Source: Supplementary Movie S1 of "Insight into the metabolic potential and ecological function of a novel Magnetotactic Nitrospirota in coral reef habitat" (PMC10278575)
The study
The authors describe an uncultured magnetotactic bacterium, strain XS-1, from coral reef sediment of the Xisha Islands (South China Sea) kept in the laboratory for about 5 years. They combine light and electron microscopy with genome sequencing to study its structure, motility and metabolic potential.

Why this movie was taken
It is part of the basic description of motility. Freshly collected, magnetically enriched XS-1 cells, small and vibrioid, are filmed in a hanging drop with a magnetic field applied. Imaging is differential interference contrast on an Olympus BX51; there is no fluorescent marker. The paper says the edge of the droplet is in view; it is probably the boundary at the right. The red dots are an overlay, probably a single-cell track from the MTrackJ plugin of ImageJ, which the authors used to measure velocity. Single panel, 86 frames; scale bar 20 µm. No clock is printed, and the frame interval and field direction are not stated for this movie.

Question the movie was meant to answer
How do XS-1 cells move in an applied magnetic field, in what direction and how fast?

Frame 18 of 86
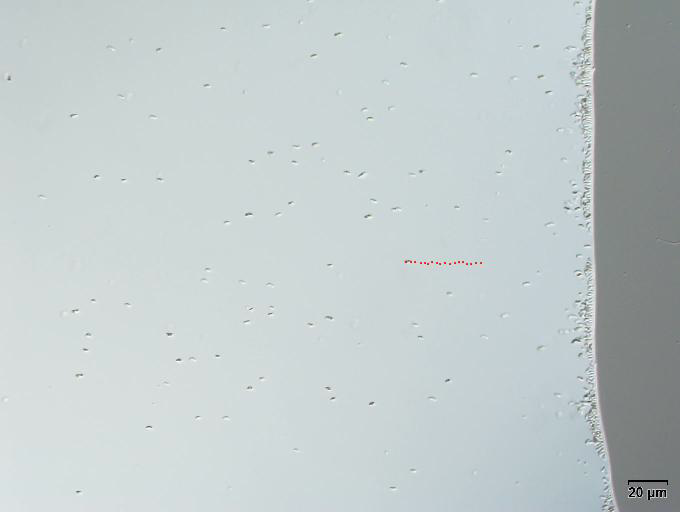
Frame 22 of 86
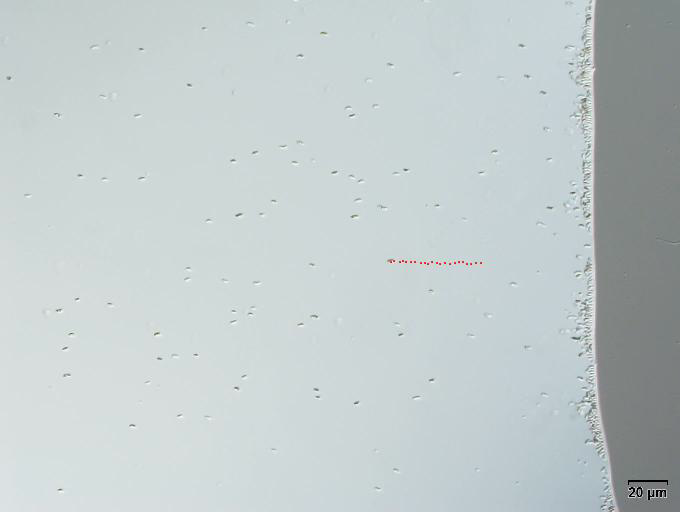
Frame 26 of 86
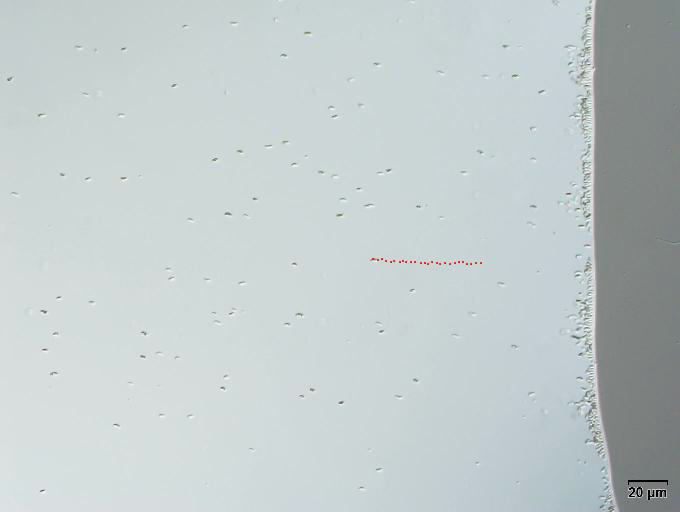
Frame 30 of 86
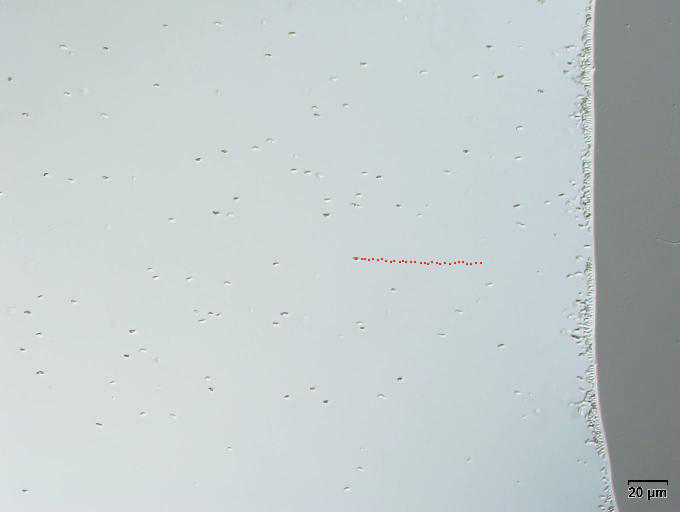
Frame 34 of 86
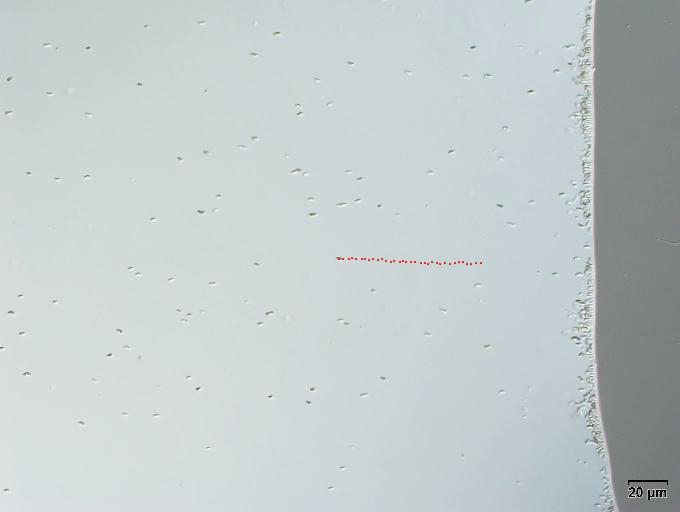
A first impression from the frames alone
A stalled cell glides about 37 µm sideways, almost at right angles to its own long axis. Seen: once this cell stops, its position along the swimming axis changes by only about 4 µm through frame 86. It meanwhile slides steadily toward the track by roughly 37 µm, about 0.5 µm per interval or a quarter of cruising speed (rough readings from the contact sheets; identity is least certain around frames 34-38, when a swimmer passes over it). The slide keeps one sign over about 68 intervals, which does not look like diffusion. Established: a uniform sideways flow of this size would tilt the path of a 2 µm-per-interval swimmer by about 15 degrees. Seen: the tracked cell deviates only about 2 degrees, and to the opposite side. Inference: either the stalled cell lies in a layer with its own flow, or 'stalled' is an active state. A body that counter-rotates against turning flagella without net thrust, for example because opposing flagella cancel, could roll broadside along a surface while magnetic torque holds its axis. Such a rolling mode is not in the background.

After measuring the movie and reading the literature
Halted magnetic bacteria slide sideways, cause untested
In one droplet, three of six magnetic bacteria seen to halt in mid-drop glided 15–39 µm sideways in the same direction while staying roughly lined up with their neighbours, which may be rolling along a surface, although a thin surface flow has not been ruled out.

What is missing comes first. This movie cannot show depth, flagella or surface contact, and it has no tracer beads, killed cells or field reversal. The one direct test of rolling, a search for a rotation rhythm, was mostly negative in the sliding cells. The cause therefore stays open.

The event itself is real. Most XS-1 cells swim away from the right-hand edge in nearly parallel lines at about 2 µm per frame. Cell A arrives as such a swimmer, halts near frame 14, and then moves about 39 µm across the swimming direction while shifting about 4 µm along it. Nothing else in view drifts. Crops of successive frames rule out a chain of different cells, except for a possible swap while two swimmers cross A at frames 33–41.

Of six well-imaged cells that halt in mid-drop, three slide (A, B, C), all the same way and in one patch, and three stay put (D, E, F). B later swims off untouched; C leaves after meeting another cell. Halting alone does not produce the glide.

Is it flow? None of 8 swimmer tracks passing 10–15 px from a slider, none of 13 at 15–25 px, and none of 11 crossing A's patch shares the slide. A and C slide at twofold different speeds in the same frames. But A and B slide at the same speed with weakly similar fluctuations, and the three tracks passing closest have sideways speeds of 0 to 0.65 px per frame, above normal. A thin flow at a surface is not excluded.

Is it rolling? XS-1 has a single polar flagellum, so opposing flagella are not supported. A turning flagellum makes the body counter-rotate, and near a wall body and flagellum are pushed sideways in opposite directions, giving circles (PMC6356978). The field could resist the turn and leave a glide; this is inference. Sliders at speed change appearance faster than halted non-sliders, and are tilted 11–15°, more than most swimmers. Yet 11 of 44 ordinary swimmers change appearance just as fast, so this is not proof.

The source paper reports swimming speed and edge 'volcano' behaviour, and no sideways glide in the passages, Figures 1, 2 and S1, or the table I checked. What is left as new is a halted, field-aligned cell gliding broadside, in three cells of one drop. I put rolling at about 40% and surface flow at about 37%. Beads and killed aligned cells at the same depth, faster filming with labelled flagella, and field reversal would decide.

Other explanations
(1) Thin interfacial or layered flow, about 0.37. FOR: same direction; all three in one patch; A and B have the same mean speed (1.20 and 1.21 px/frame) in shared frames, with weakly positive fluctuation correlation 0.29 (n=34 overlapping-window values, not independent); the 3 swimmer tracks nearest to sliders (within 10 px) have vy 0.65, 0.25 and 0.00, higher than usual, though overlap of images may cause this; D–F may be stuck and so cannot report flow. AGAINST: 0 of 21 track entries at 10–25 px and 0 of 11 swimmers crossing the patch share it; A and C differ twofold in the same frames, though 33 µm apart. Depth unknown, so not excluded. (2) Slow active sideways, out-of-plane or non-polar swimming, about 0.13. Against: axis stays near the swimming axis. (3) Capture by neighbours or an unseen thread, about 0.09. For: a local crowd forms. Against: A and B slide with no cell near them late on. (4) Linking of different cells, about 0.01: excluded by inspection except a possible swap in A at frames 33–41. (5) Stage drift: excluded. (6) First reader's opposing flagella: contradicted by the single polar flagellum.

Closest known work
Nearest opened: PMC6356978 (passages), a model of magnetotactic swimmers, states that flagellar rotation and body counter-rotation make body and flagella 'roll' sideways in opposite directions near a wall, giving circular paths. Same candidate force; it does not (in passages read) describe a halted cell gliding broadside. That descriptive event is what is left as new. PMC11402855 (passages): E. coli drift across a preferred direction at a surface, but while swimming and tumbling. PMC9365388, PMC7175107: keyword passages on magnetotactic cells, no such glide found. PMC7419309, PMC6841940: collective flows of magnetotactic bacteria under a field, relevant to the flow rival. PMC4438609 not opened.

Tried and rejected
First tracker split A and took red overlay dots for stationary cells; discarded. Periodogram for rolling: mostly negative in sliders although 66% of 44 swimmers gave p<0.02, so the test can find rhythm. Image-decorrelation as proof of rolling: rejected as non-specific. Faint out-of-focus objects move slowly in mixed directions and give no consistent background flow. Video_2 tracking unusable. Literature searches without a direct match: checks.

